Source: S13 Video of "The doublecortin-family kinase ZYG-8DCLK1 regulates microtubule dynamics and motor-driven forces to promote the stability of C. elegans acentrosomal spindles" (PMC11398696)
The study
C. elegans oocytes build their meiotic spindle without centrosomes. The authors remove ZYG-8, a conserved doublecortin-family kinase, using auxin-inducible degradation (AID), and test what it does in the spindle.

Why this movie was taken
It is part of a fluorescence recovery after photobleaching (FRAP) experiment, with companion movies of spindles without auxin and of bleaching near a pole. The worm carried degron-tagged ZYG-8 and spent 18 hours on auxin plates (long-term depletion); its oocytes were then dissected into medium and filmed at once on a spinning disk confocal. Green is GFP::tubulin, marking spindle microtubules; ZYG-8 also carries GFP but is not detectable at these settings. Single panel, one oocyte spindle. A 405 nm laser bleaches a small region near the spindle center. Three frames precede the bleach; time 0 is the bleach. The printed clock (min:sec) runs from -00:01 to 01:59. Scale bar 5 µm.

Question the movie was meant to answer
In a spindle depleted of ZYG-8, does tubulin fluorescence return to the bleached central region, and how quickly?

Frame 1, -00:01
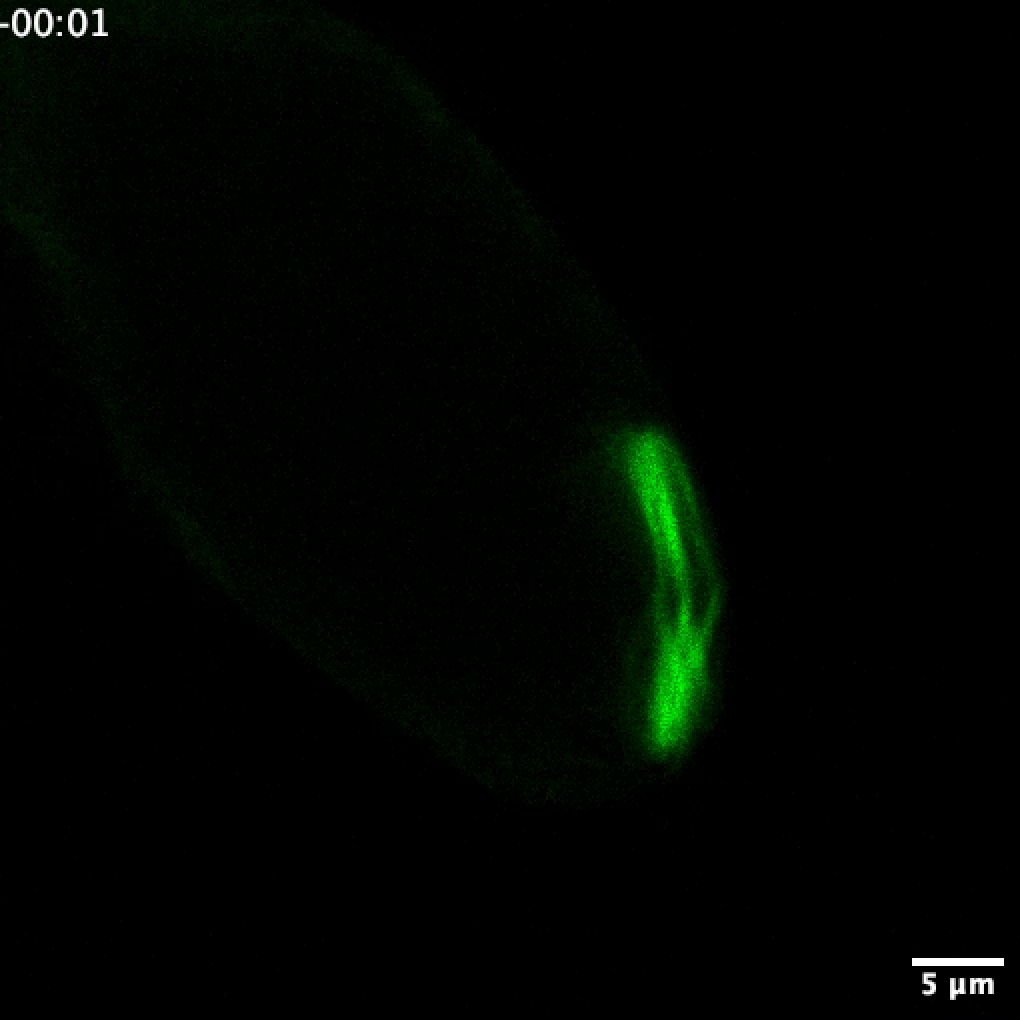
This oocyte has built a meiotic spindle without centrosomes. In C. elegans oocytes, microtubules assemble around the breaking-down nucleus, and motors and crosslinkers sort them into a bipolar array of many short, overlapping microtubules. Tomography puts their average near 1 µm, with likely minus ends spread through the metaphase spindle rather than confined to the poles [PMC8225387]. KLP-18/kinesin-12 supplies the main outward force, kinesin-5/BMK-1 a redundant one, and dynein pulls inward [PMC8963883]. Tubulin normally exchanges fast, as microtubules grow, shrink and are replaced. ZYG-8, a doublecortin-family kinase that binds microtubules, has been depleted here.

GFP::tubulin shows a spindle lying against the cortex at one end of the oocyte. It is still bipolar but abnormal: about 17.5 µm long, against about 11 µm in the companion spindle without auxin, and bowed. Microtubules are dense in the two half-spindles, while only a few thin bundles bridge the middle, one of them bent outward toward the cortex. This suggests the halves have been pushed apart and the midzone is thinned or buckled, although an anaphase stage can't be excluded because chromosomes are unlabelled.

The bleach will darken tubulin near the center. Rapid recovery would mean that microtubules there still turn over or that unbleached ones slide in; slow recovery would mean stabilized microtubules. Free tubulin in the cytoplasm is the faint background source.

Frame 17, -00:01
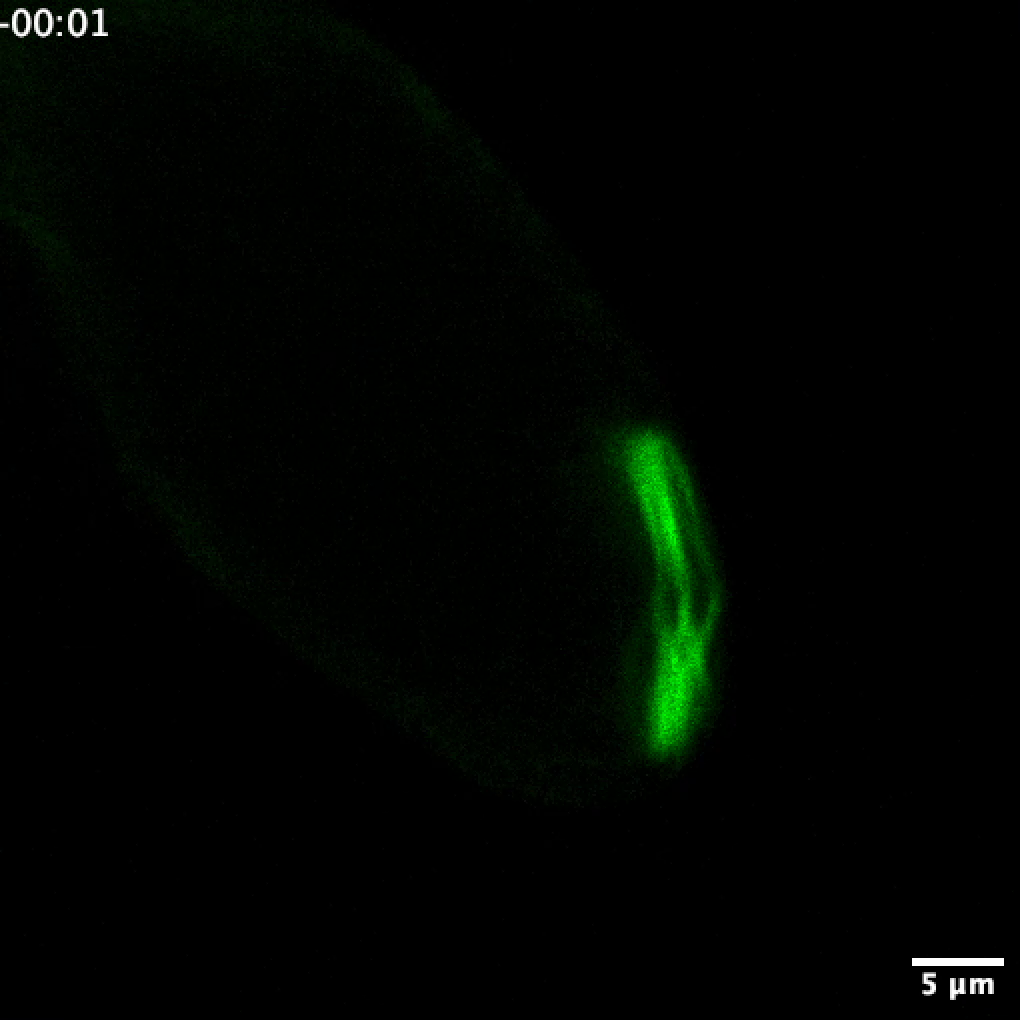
The spindle has not visibly changed, which is expected because this is still before the bleach and within about a second of the previous frame. Both dense half-spindles keep their length and bend, and the same few bundles still bridge the thin middle, including the one bowed toward the cortex. The small differences in GFP::tubulin brightness along the bundles are within frame-to-frame noise.

A steady shape does not mean the microtubules are static. Subunits could be exchanging rapidly with the cytoplasmic pool while the total polymer stays constant, and uniformly labelled tubulin would hide that turnover. The bleach is needed to reveal it by marking one set of subunits. These frames therefore provide the baseline. Because the bridge holds so little polymer, later movement or rearrangement of a single bundle could alter central fluorescence as much as true turnover, so the bundles' positions need to be followed along with their brightness.

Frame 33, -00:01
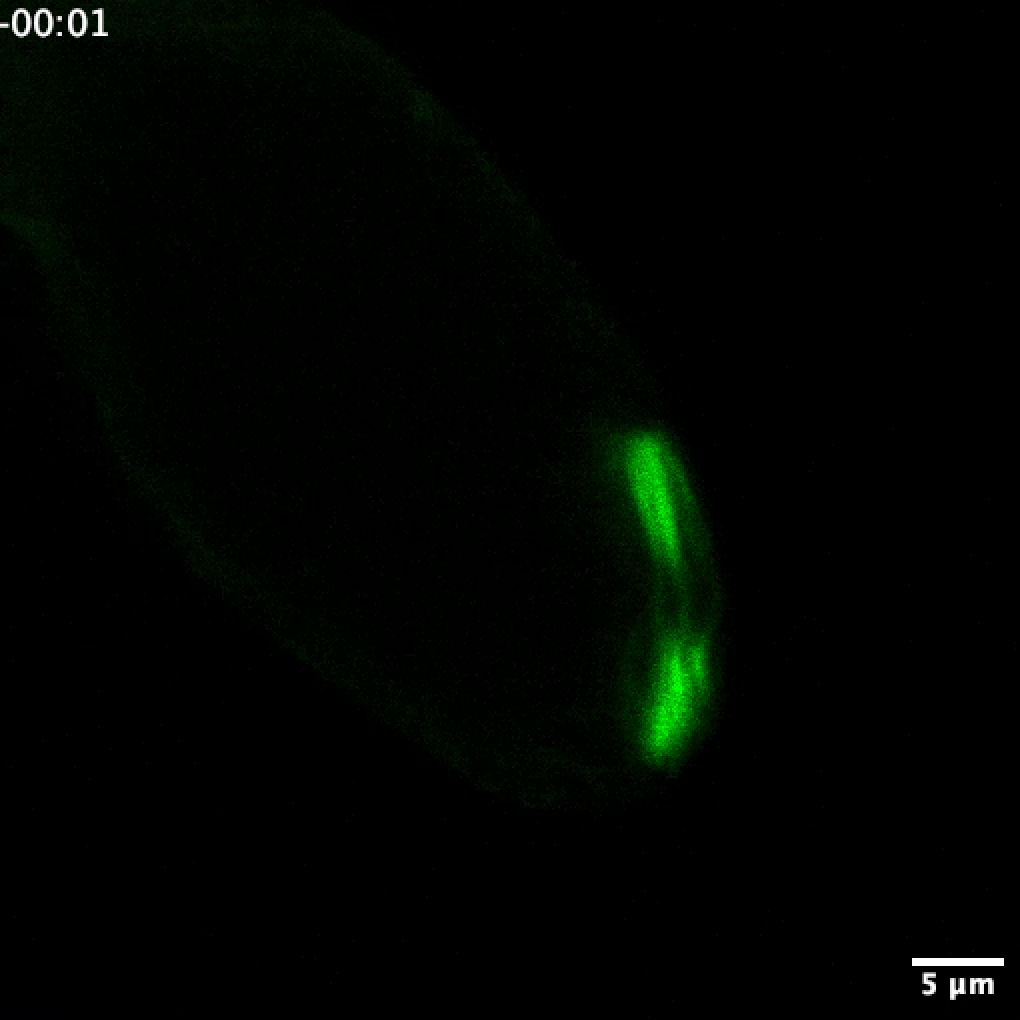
The microtubules in the middle of the spindle have abruptly lost most of their GFP::tubulin signal, almost certainly because the laser has bleached them. The printed clock still reads just before zero, so it probably lags or is rounded here. The bridging bundles all dim together in one step across about 4–5 µm, while both half-spindles stay bright. The stubs at the edge of one half now end where continuous bundles ran before.

Faint strands still cross the gap and the halves remain about as far apart, which suggests that the bridge persists with dark subunits rather than having broken or depolymerized. The cortex-side bundle also fades beyond the gap, and the spindle shifts slightly, so a small focus change may contribute to the dimming.

The gap then stays dark, with no resolvable refilling or inward movement of its bright edges. This very short interval cannot yet distinguish stable microtubules from ones turning over within seconds.

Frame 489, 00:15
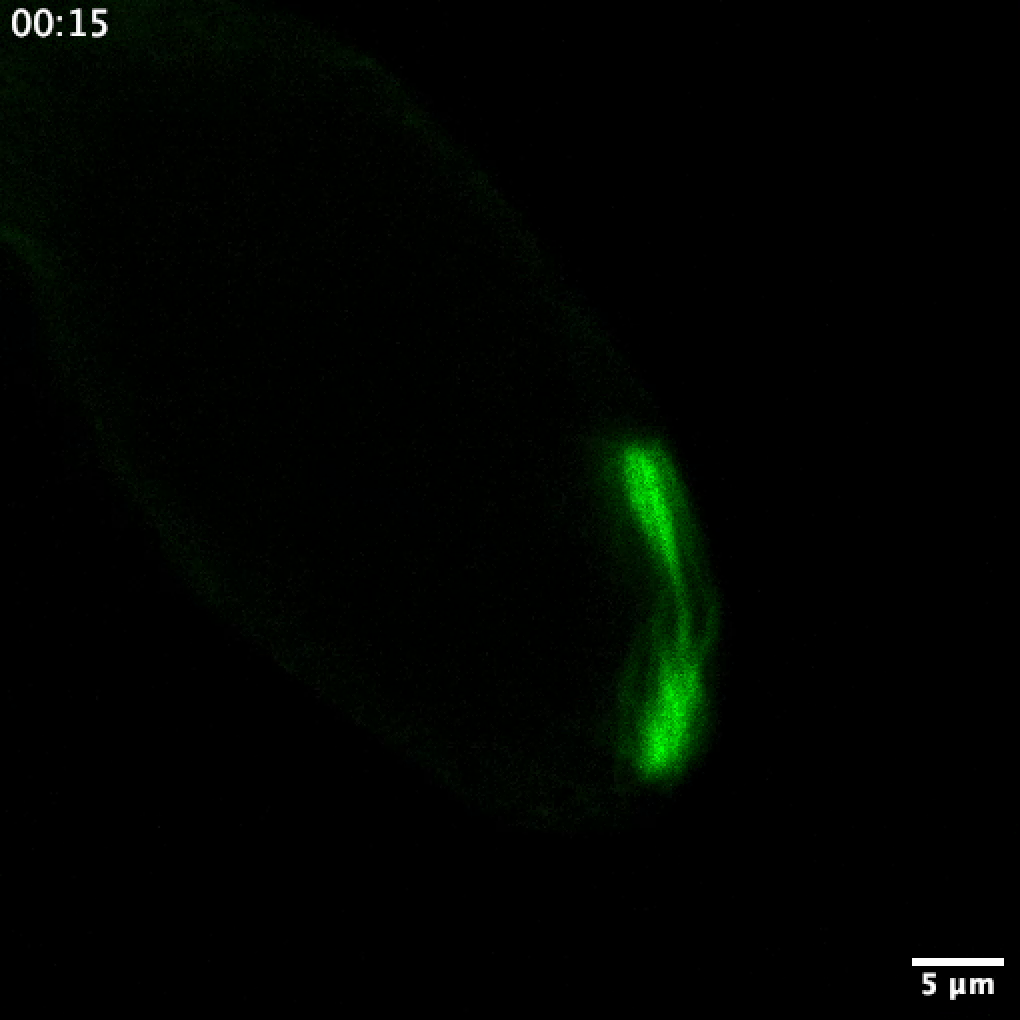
The microtubules bridging the spindle center are steadily regaining fluorescent tubulin, so polymer there still exchanges despite ZYG-8 depletion, but recovery is far from finished. The bundles are still dim at about 2 s, become distinct strands by 7 s, and by 15 s a thin central bundle joins the halves again, with the bowed cortex-side bundle also visible. Summed across the gap, GFP::tubulin climbs only from about half to a little under two-thirds of its pre-bleach level, roughly a quarter of what was lost; the brightest bundles regain about 40%.

Signal returns throughout the gap, somewhat sooner on the side nearer the oocyte tip, rather than as two bright edges closing in. This favors bleached subunits being lost while microtubules regrow or newly nucleate from the unbleached cytoplasmic pool. Inward sliding alone is less likely: in normal metaphase spindles, marks made near the poles travel poleward at about 8.5 µm/min [PMC8225387], away from the center.

The spindle lengthens by about 0.5 µm to 18 µm over these 15 s, so its poles are separating as the bridge refills. The strands also shift and converge as they brighten, so bundle rearrangement or refocusing may contribute.

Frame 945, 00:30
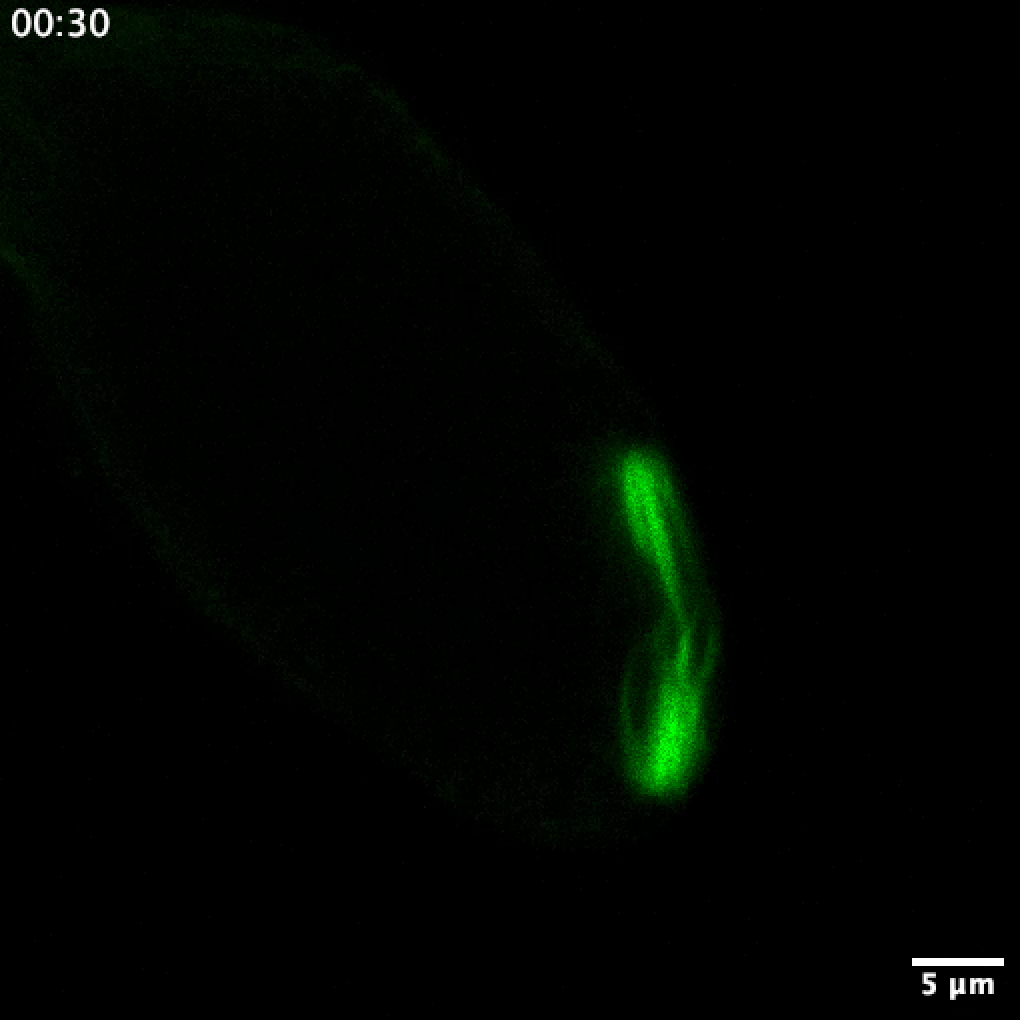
The bridge between the half-spindles keeps gaining fluorescent tubulin while the spindle lengthens and its bundles bend. Summed central signal reaches about 70% of its pre-bleach level relative to the half-spindles, and the brightest bundles about three-quarters, so exchange was still under way after 15 s and the earlier return was not a passing refocus. The central bundle remains continuous, with no dark band left. The middle held little polymer before the bleach too, so its remaining dimness is not all missing recovery.

Meanwhile the bundles bend and separate. On the cytoplasmic side of the half-spindle nearer the oocyte tip, a faint strand sharpens from about 20 s into a bowed arc, detached in its middle but rejoining near the pole and the center. The bridge's kink becomes tighter and more local, though the overall angle between the halves hardly changes, and the spindle lengthens by about 0.5 µm to 18.6 µm. Bowing during elongation suggests bundles are growing or sliding faster than their ends can separate, so they buckle where lateral crosslinking is weak. Outward force from KLP-18 or BMK-1 is a plausible driver, but not tested here. ZYG-8 stiffens microtubules in the zygote [PMC13340844], so more flexible bundles are another possibility, and part of the arc may have rotated into focus.

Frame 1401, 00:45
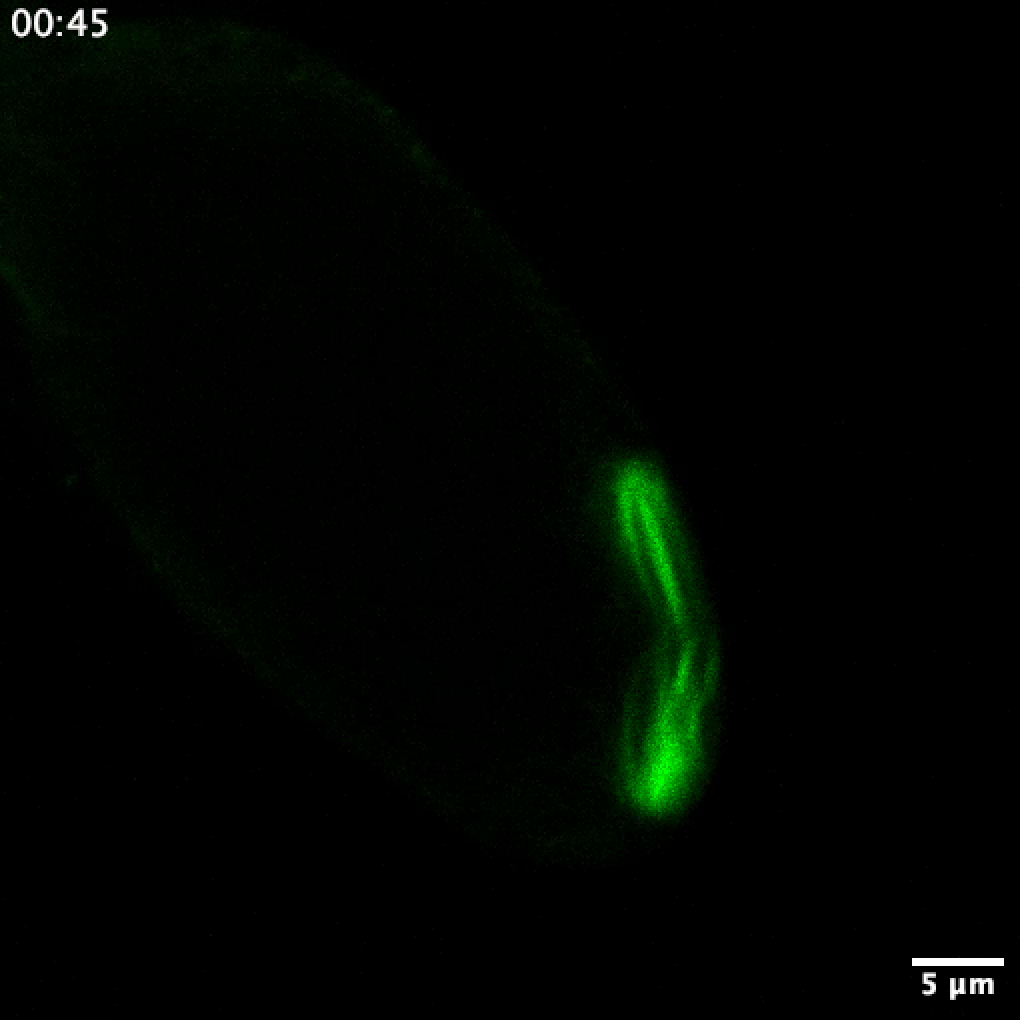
The half-spindles are now rearranging internally as the spindle goes on lengthening and bending, while recovery of tubulin at the center slows toward a plateau, at about three-quarters of the pre-bleach signal relative to the half-spindles. In the half farther from the oocyte tip, a dense, nearly uniform mass resolves from about 35 s into two bundles that splay apart toward the center but stay joined at the pole. In the other half, the bowed arc becomes harder to pick out as fainter strands fill the space beside it, and the main mass begins to part into two strands. Microtubules are probably tightly gathered at the poles but loosely crosslinked along their length, so bundles can separate and shift, though rotation through the thin focal plane could produce some of this.

The two main bundles now meet at the kink as slightly offset ends with a dim junction, so the bridge looks less continuous than at 30 s. Sliding, local loss of polymer or bundles leaving focus could each explain that, so dimness here shouldn't be read as failed turnover. The whole oocyte drifts up to about 1 µm in the direction of its tip and carries both poles with it, but the leading pole moves farther than the trailing one. The spindle thus gains about 0.4 µm, to 19 µm, and the angle of the bend deepens from about 25° to 30°, so the elongation is continuing.

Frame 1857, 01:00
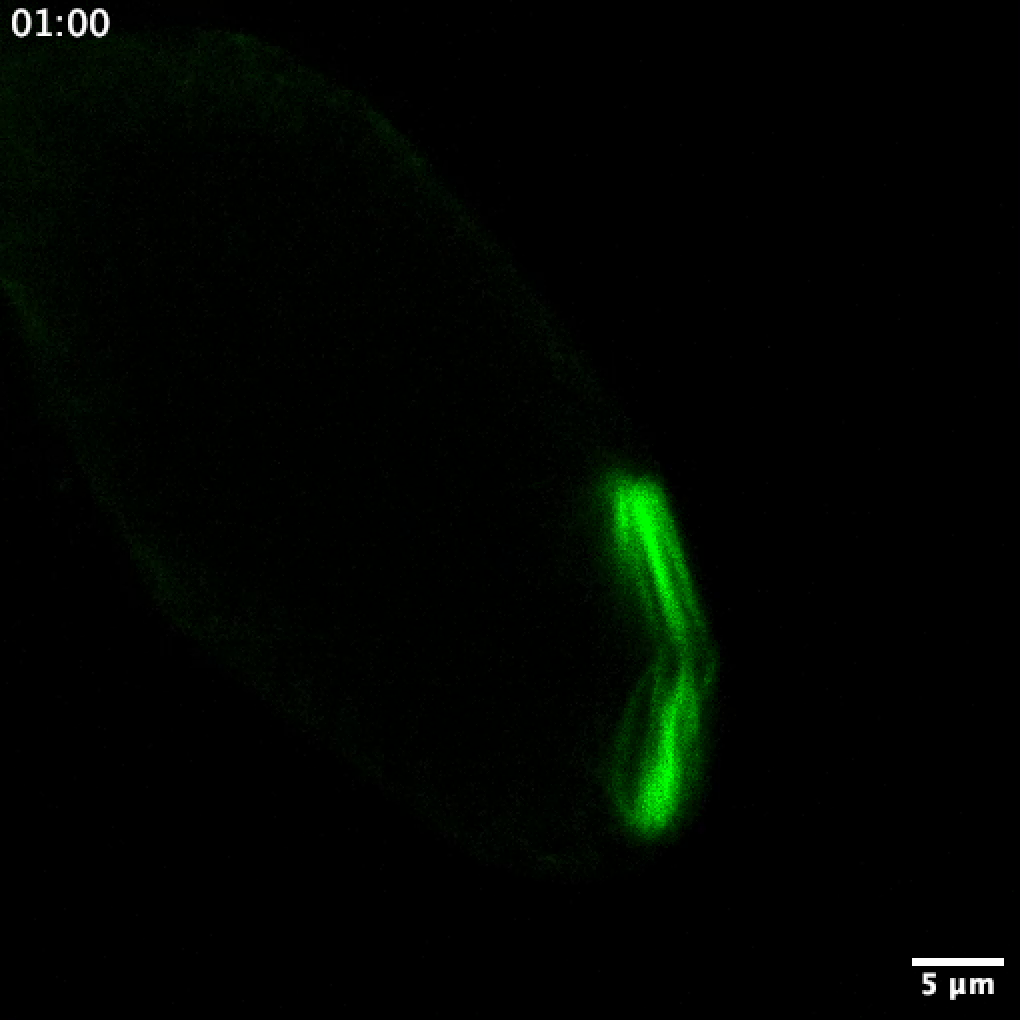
The bundles bridging the two half-spindles are still intact and carry fluorescent tubulin a minute after the bleach. For most of this interval the spindle holds the same kinked shape, while the half farther from the oocyte tip gradually dims and blurs. At about 57 s the two main bundles can be followed to a meeting point at the outside of the bend; over the next 2 to 3 s a different set of strands sharpens, and the thin cortex-side bundle curves around them.

In that step the half farther from the tip brightens by well over half, although it was never bleached, while the other half sharpens with little change in total signal. The center brightens no more than the halves do. This is therefore probably a focus shift or slight rotation rather than a burst of polymerization or late recovery. The dim junction at 45 s was more likely bundles out of focus than lost polymer.

Bowed arcs on the cytoplasmic side of the half nearer the oocyte tip now stand clear again, converging near the pole and the bend but separating between them, which supports weak lateral crosslinking. Elongation slows: length gains only about 0.1 µm up to 57 s, and a further 0.3 µm arrives with the focus step, so it can't be counted with confidence. Even so, the spindle is nearly 2 µm longer than before the bleach.

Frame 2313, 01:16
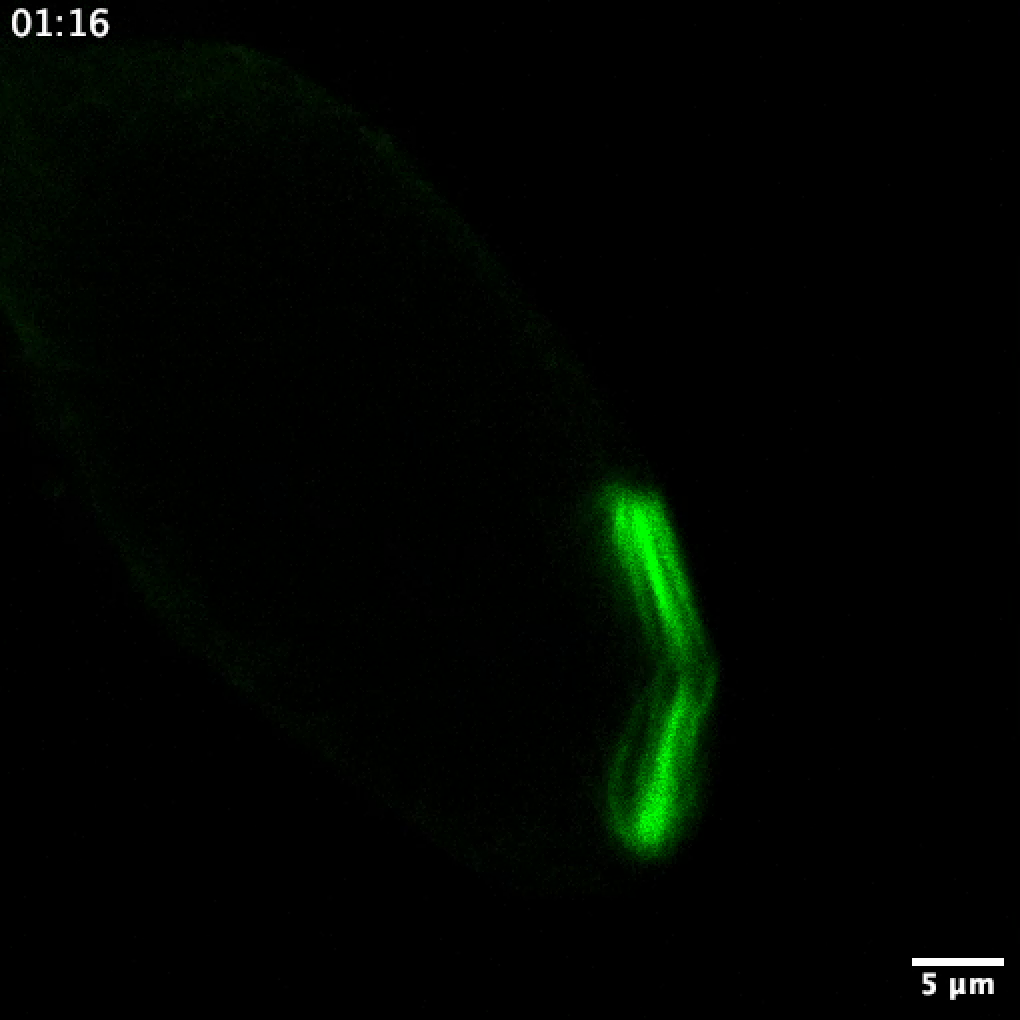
The spindle is bending a little further at its weak middle and still lengthening, while its microtubule bundles stay intact and the central GFP::tubulin signal holds steady relative to the half-spindles. The two half-spindles remain fairly straight, but the one nearer the oocyte tip tilts by two to three degrees, taking the bend to about 35°. The sparse midzone thus behaves like a hinge between two stiffer bundle arrays. Cortical confinement or continued outward sliding could load that hinge; these frames cannot separate the two, and rotation may contribute. In anaphase spindles lacking two midzone crosslinkers, bending depends on cortical myosin [PMC10775986], so a weak midzone pushed by the cortex is a reasonable guess.

In the half nearer the tip, the strands resolve into a straight main bundle and separate arcs on its cytoplasmic side, still joined near the pole and converging toward the bend. This persistence strengthens the case for real splaying rather than passing blur. The oocyte drifts by nearly 1 µm and carries both poles, the leading one farther, so the spindle gains about 0.3 µm, to 19.7 µm. The gain is small but goes the same way as in earlier intervals, with no focus step to explain it. A steady central signal fits recovery near its plateau, with turnover continuing unseen.

